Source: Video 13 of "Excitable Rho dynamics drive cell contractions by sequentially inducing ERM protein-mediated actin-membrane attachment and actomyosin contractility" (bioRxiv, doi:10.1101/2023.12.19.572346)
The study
The authors film single, sparsely plated, unpolarised human endothelial cells (HT-HUVEC, hTERT-immortalised umbilical vein cells), whose edges move out and in at random over minutes. They ask how activity of the small GTPase Rho and its effectors relates to these edge movements.

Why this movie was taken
It combines live imaging with staining of the same cell; no drug treatment is mentioned. Left, "Rho sensor": FRET/CFP ratio of the RhoB sensor, reporting Rho activity, scaled 0.7 to 1.3 (apparently blue low, yellow high; no colour bar). Centre, "MLC": mRuby3-tagged myosin regulatory light chain, which is diffuse when inactive and forms puncta in myosin filaments. Right, "pERM": antibody staining for phosphorylated (active) ezrin-radixin-moesin proteins, which link actin to the plasma membrane. This panel is black during live imaging and is filled only at the end, after fixation. Live images are 1 min apart and cover the 14 min before fixation. Scale bar 20 µm.

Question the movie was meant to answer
How does the distribution of active ERM proteins in the fixed cell compare with the preceding edge movements, Rho activity and myosin?

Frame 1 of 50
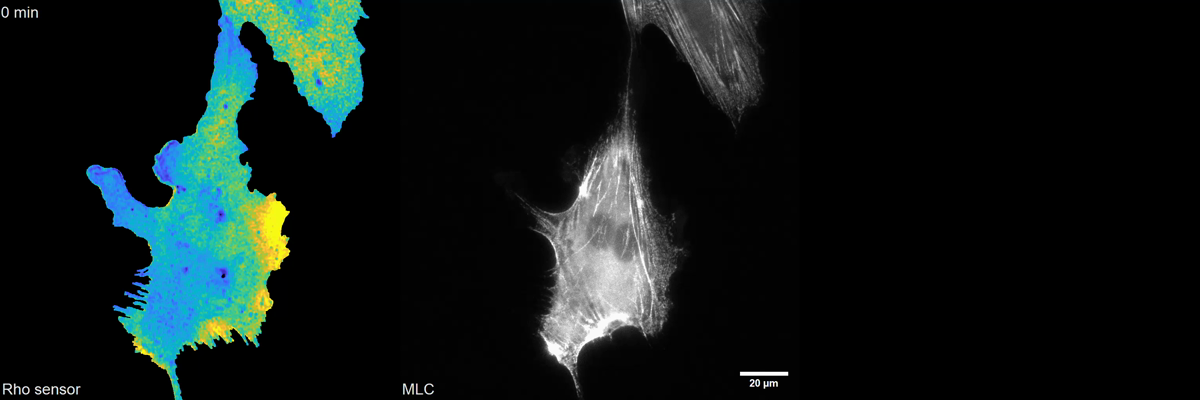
This endothelial cell has no fixed front, so each stretch of its edge can switch between extending and pulling back. Actin polymerisation, usually driven by Rac, pushes the membrane out. Rho, through ROCK, raises myosin light chain phosphorylation, so myosin II assembles into contractile filaments. Rho can also favour ERM phosphorylation, in epithelial cells through the kinases LOK and SLK rather than ROCK (PMC10830128). This opens ERM proteins to tie cortical actin to the membrane and, in other cells, restrains protrusion. Fixing the cell after 14 min of filming will show whether active ERM follows recent edge history, Rho or myosin; that panel is still empty.

The cell is already divided into zones. Rho activity is highest along one flank, with smaller patches at the end away from the neighbouring cell, and lowest in two smooth, rounded lobes on the opposite side, which are probably protrusions. Thin spikes below these lobes may be retraction fibres left by an earlier withdrawal, yet Rho is low there now. Myosin is built into long stress fibres and dense bundles along concave edges. The smaller Rho patches lie on or beside such bundles, but the Rho-rich flank holds only sparse, punctate myosin, so Rho activity and assembled myosin do not simply coincide. One frame cannot show which edges are moving.

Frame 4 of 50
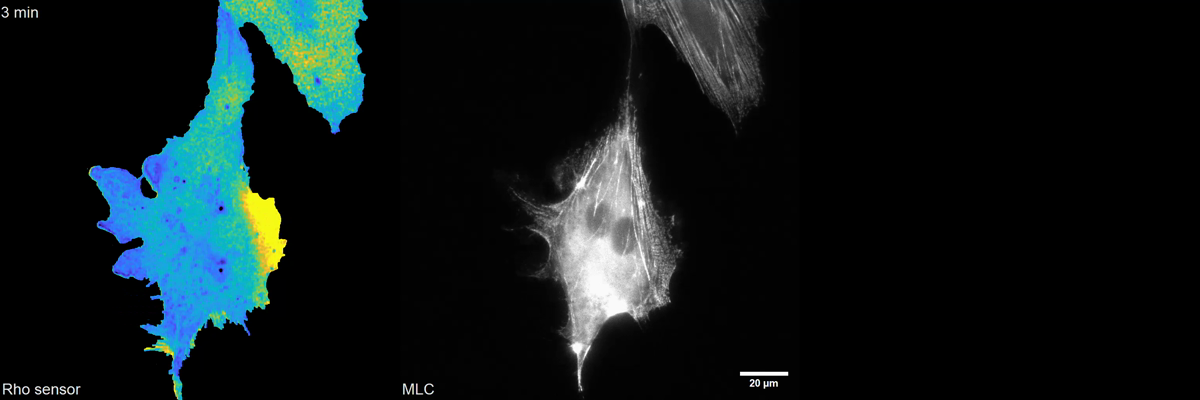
The cell is redistributing its edge, extending the low-Rho side while pulling in the end away from its neighbour. The existing lobe widens, and by 2 min a second one pushes out below it from the formerly spiky edge, growing further by 3 min. Rho stays low in both, consistent with Rac-driven actin assembly meeting little Rho-driven contraction.

The corner beside the tail withdraws, leaving thin fibres still attached to the substrate, some with high Rho. This supports retraction as the origin of such spikes, although some of those seen at the start have now given way to protrusion.

The adjoining concave edge pulls in fastest, by about 8 µm, yet its Rho patch fades while myosin remains bright, so assembled filaments may outlast the Rho signal. Some of the brighter, diffuse MLC probably reflects a thicker cell body. On the opposite flank, the high-Rho zone enlarges and spreads inward while the outer edge retracts slowly, by about 2 µm in 3 min. High Rho thus accompanies retraction there, but the strongest Rho does not give the fastest retraction, perhaps because little myosin is assembled in that flank.

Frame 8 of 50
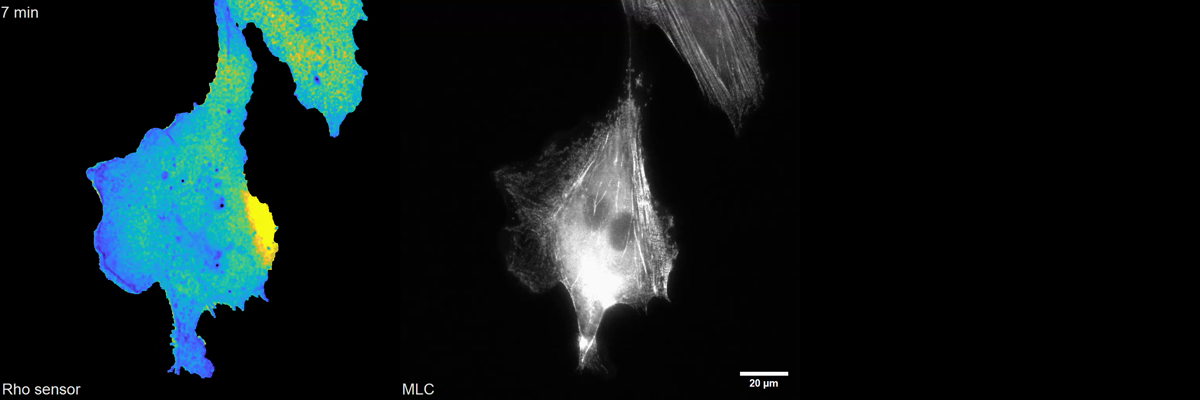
The cell fills the gaps between its low-Rho lobes, so that by 5 min they have joined into one broad lamella. Its outermost front then largely stalls, but the lower part still rounds outward and the edge running up to the neck advances a further 4–5 µm by 7 min. Actin assembly probably pushes the concave edges forward as contractile tension there falls, because the myosin bundles lining those edges disappear and scattered puncta and short filaments appear in the new lamella. Whether these form anew or derive from the old bundles is unclear. Rho stays lowest along the advancing rim and rises slightly behind it.

The Rho-rich flank keeps withdrawing slowly, by roughly 3 µm, at much the same pace as before, while the zone narrows and shortens. High Rho thus goes with slow, steady retraction rather than a sudden collapse of the edge.

The thin tail shortens, its Rho-rich fibres are lost, and by 6–7 min its end spreads into a small low-Rho lobe. Bright myosin persists just behind it, so nearby assembled filaments do not prevent local protrusion.

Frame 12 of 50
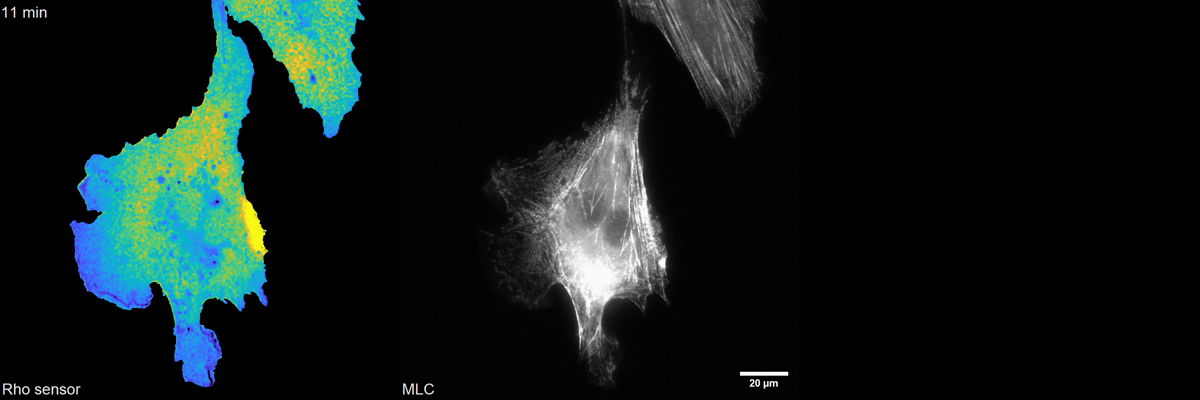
The cell turns its broad lamella back into separate lobes, and one stretch of edge switches from protrusion to retraction. From 8 min a notch forms because the edge stalls at one point while both neighbours advance, the lower lobe by roughly 8 µm; the stall noted earlier was only a pause. Actin assembly probably persists in the lobes and fails at the notch. Rho is not visibly raised there and the notch base does not draw back, so local Rho-driven contraction is not evident.

The edge between lamella and neck, which had been advancing, instead pulls back by 2–3 µm as Rho rises behind it and across the cell interior, while the lobes stay low. This fits Rho activation joining a switch to retraction, though 1 min sampling does not show which came first. The neighbour rises only slightly and briefly, so ratio drift explains little.

The opposite flank retracts faster, by 4–5 µm, and its Rho-rich strip narrows while staying intense. A bright myosin focus grows at the flank's lower corner, just past the strip's end, where Rho was high earlier but is falling. Myosin there may lag Rho, or retraction may crowd existing filaments together.

The tail's low-Rho lobe enlarges as the bright myosin focus behind it disperses, probably relaxing local tension.

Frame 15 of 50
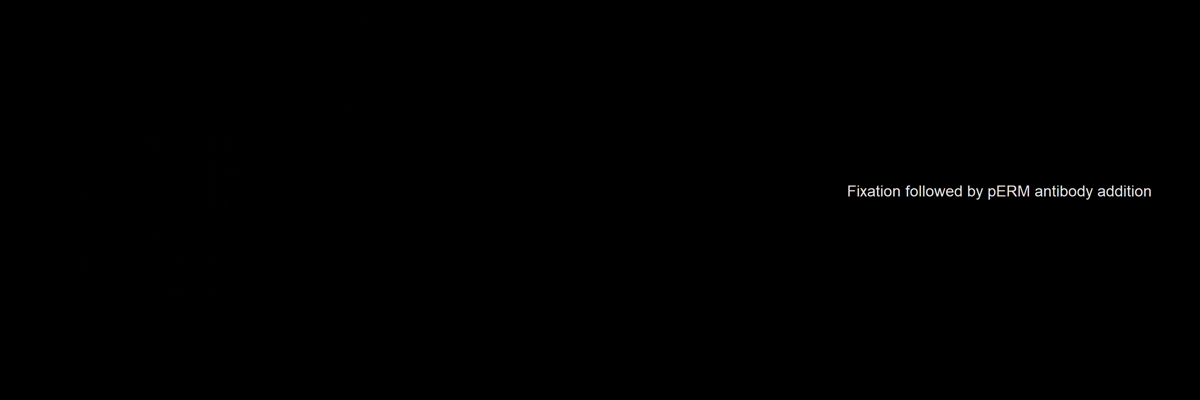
The cell keeps its polarity until fixation, with one flank contracting and the low-Rho side fluctuating. On that side the notch mostly fills by 12 min, joining the lobes, as the lower lobe draws back slightly; by 13 min the edges beside the remaining shallow notch have edged forward again. Rho stays low through this reversal, so local swings in actin assembly or adhesion probably drive it. The edge between lobes and neck behaves differently: it pulls back another 1–2 µm as Rho spreads along it.

The opposite flank retracts about 2 µm more. Myosin now forms a bright bundle along it, overlapping the Rho-rich strip and running past both ends. It was sparse there at the start, so dense myosin has appeared well after high Rho, as ROCK-driven assembly would predict. Yet myosin near this rim has roughly doubled in density since 10 min while the amount in the flank as a whole has not grown, so crowding as the edge retracts probably explains much of the late brightening.

Fixation then stops these dynamics; the blank panels say nothing about the cell. Active ERM concentrated at the flank would fit Rho and retraction, but could not easily separate them from myosin, which now overlaps both.

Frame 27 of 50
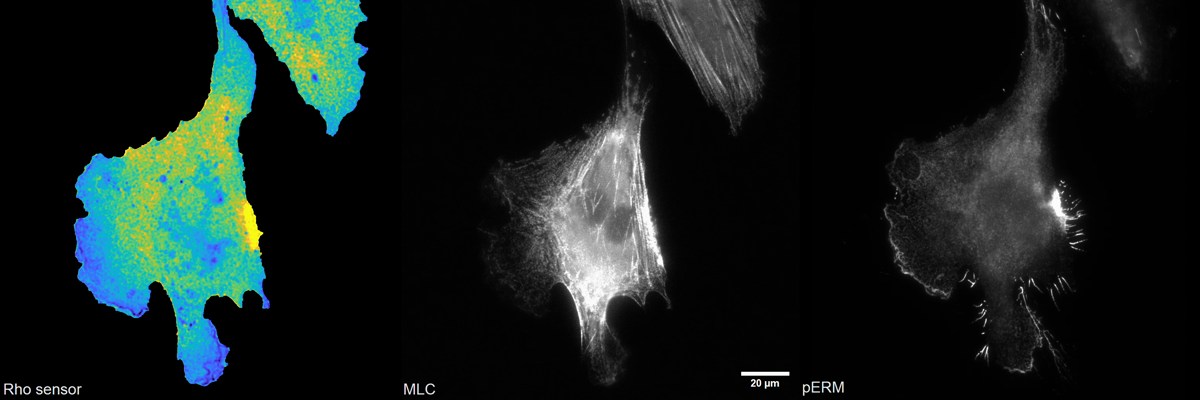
The cell had concentrated active ERM at its retracting flank. Once the stained image, which sits about 7 µm off the live ones, is aligned by cell outline, the strongest pERM patch spans nearly the whole length of the Rho-rich strip seen at 13 min and reaches somewhat further inward. Rho probably promotes ERM phosphorylation there, perhaps through LOK and SLK as in epithelial cells (PMC10830128), tying cortical actin to the membrane as the edge withdraws. pERM also marks thin spikes beyond this flank, the lower concave edges and one side of the tail. These stand on ground the cell covered earlier in filming, so they are probably retraction fibres; a branched set beyond the tail's other side lies mostly outside that ground and may be older.

Active ERM does not simply follow assembled myosin: the flank's bundle runs past both ends of the patch, and central stress fibres and the bundles at the tail's base lack matching pERM. Nor is moderate Rho with retraction sufficient, since the upper concave edge, which drew back about 4 µm from 7 min as Rho rose, stains weakly.

The low-Rho lobes still carry a thin pERM rim, brightest on the lower lobe. Other kinases could maintain it, or recent small withdrawals or folded membrane could explain it. One fixed time point cannot show whether ERM activation preceded retraction.

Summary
This unpolarised endothelial cell reshapes its edge by protruding in some places and pulling back in others. Actin assembly probably drives protrusion, while Rho can promote myosin contraction through ROCK and, in epithelial cells, ERM phosphorylation through LOK and SLK (PMC10830128).

From 0 to 3 min, the cell extends lobes on its low-Rho side and withdraws the corner beside its tail. The lobes merge into a lamella by 5 min. From 8 min they separate again because one point of the edge stalls while its neighbours advance, and Rho stays low. The edge between lamella and neck advances until 7 min, then retracts about 4 µm as Rho rises along it. The tail shortens and its end spreads into a low-Rho lobe from 6–7 min.

The opposite flank has high Rho and retracts throughout, by about 11 µm in 13 min, slowly at first and fastest around 10–11 min, as its Rho-rich strip narrows. Myosin, sparse there at first, becomes a bright bundle late in filming. After fixation, the strongest pERM staining lies at this flank, with weaker staining along the rims of the lobes and bright spikes outside withdrawn edges.

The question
Partly. In this cell the spatial match is clear: with the stained image aligned by cell outline, active ERM is strongest along nearly the whole strip of persistently high Rho on the slowly retracting flank (frames 1–14 compared with frame 27). In another cell of the study, a live ezrin reporter is likewise higher along Rho-rich edges (Video 14). The match to myosin is weaker. The flank's bundle overlaps pERM but extends farther along the edge, and central stress fibres lack matching staining. Recent retraction with moderate Rho, at the edge near the neck, is not matched by strong pERM either. Low-Rho lobes are mostly weak, yet keep a thin pERM rim.

The movie cannot show whether ERM activation preceded, followed or caused retraction, because pERM is seen once, in one cell, without total ERM, a membrane marker or a perturbation.

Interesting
1. Active ERM marks spikes beside the tail and lower concave edges, where Rho is no longer high. Nearly all but one branched set stand on ground the cell covered earlier, and some of those edges were Rho-rich at 0 min, so pERM may outlast Rho as a record of withdrawal. Fairly sure of the pattern, unsure of the persistence. Test by following a live ERM reporter through withdrawal, then staining pERM and total ERM.

2. Myosin becomes a bundle at the flank minutes after Rho is already high. Total myosin in the flank rises by about a fifth up to 7–8 min, but the later brightening comes without further gain, so crowding as the edge retracts probably adds to any ROCK-driven assembly. Moderately sure of the order. Optogenetic Rho activation, with and without ROCK inhibition, plus single-filament tracking, could separate these.

3. The tail changes from a thin process with a bright myosin focus and Rho-rich fibres into a low-Rho lobe. Loss of tension or adhesion may release protrusion. The switch is clear, but its cause is a guess. Imaging Rac, paxillin and traction forces through such switches, with local ROCK inhibition, would test it.

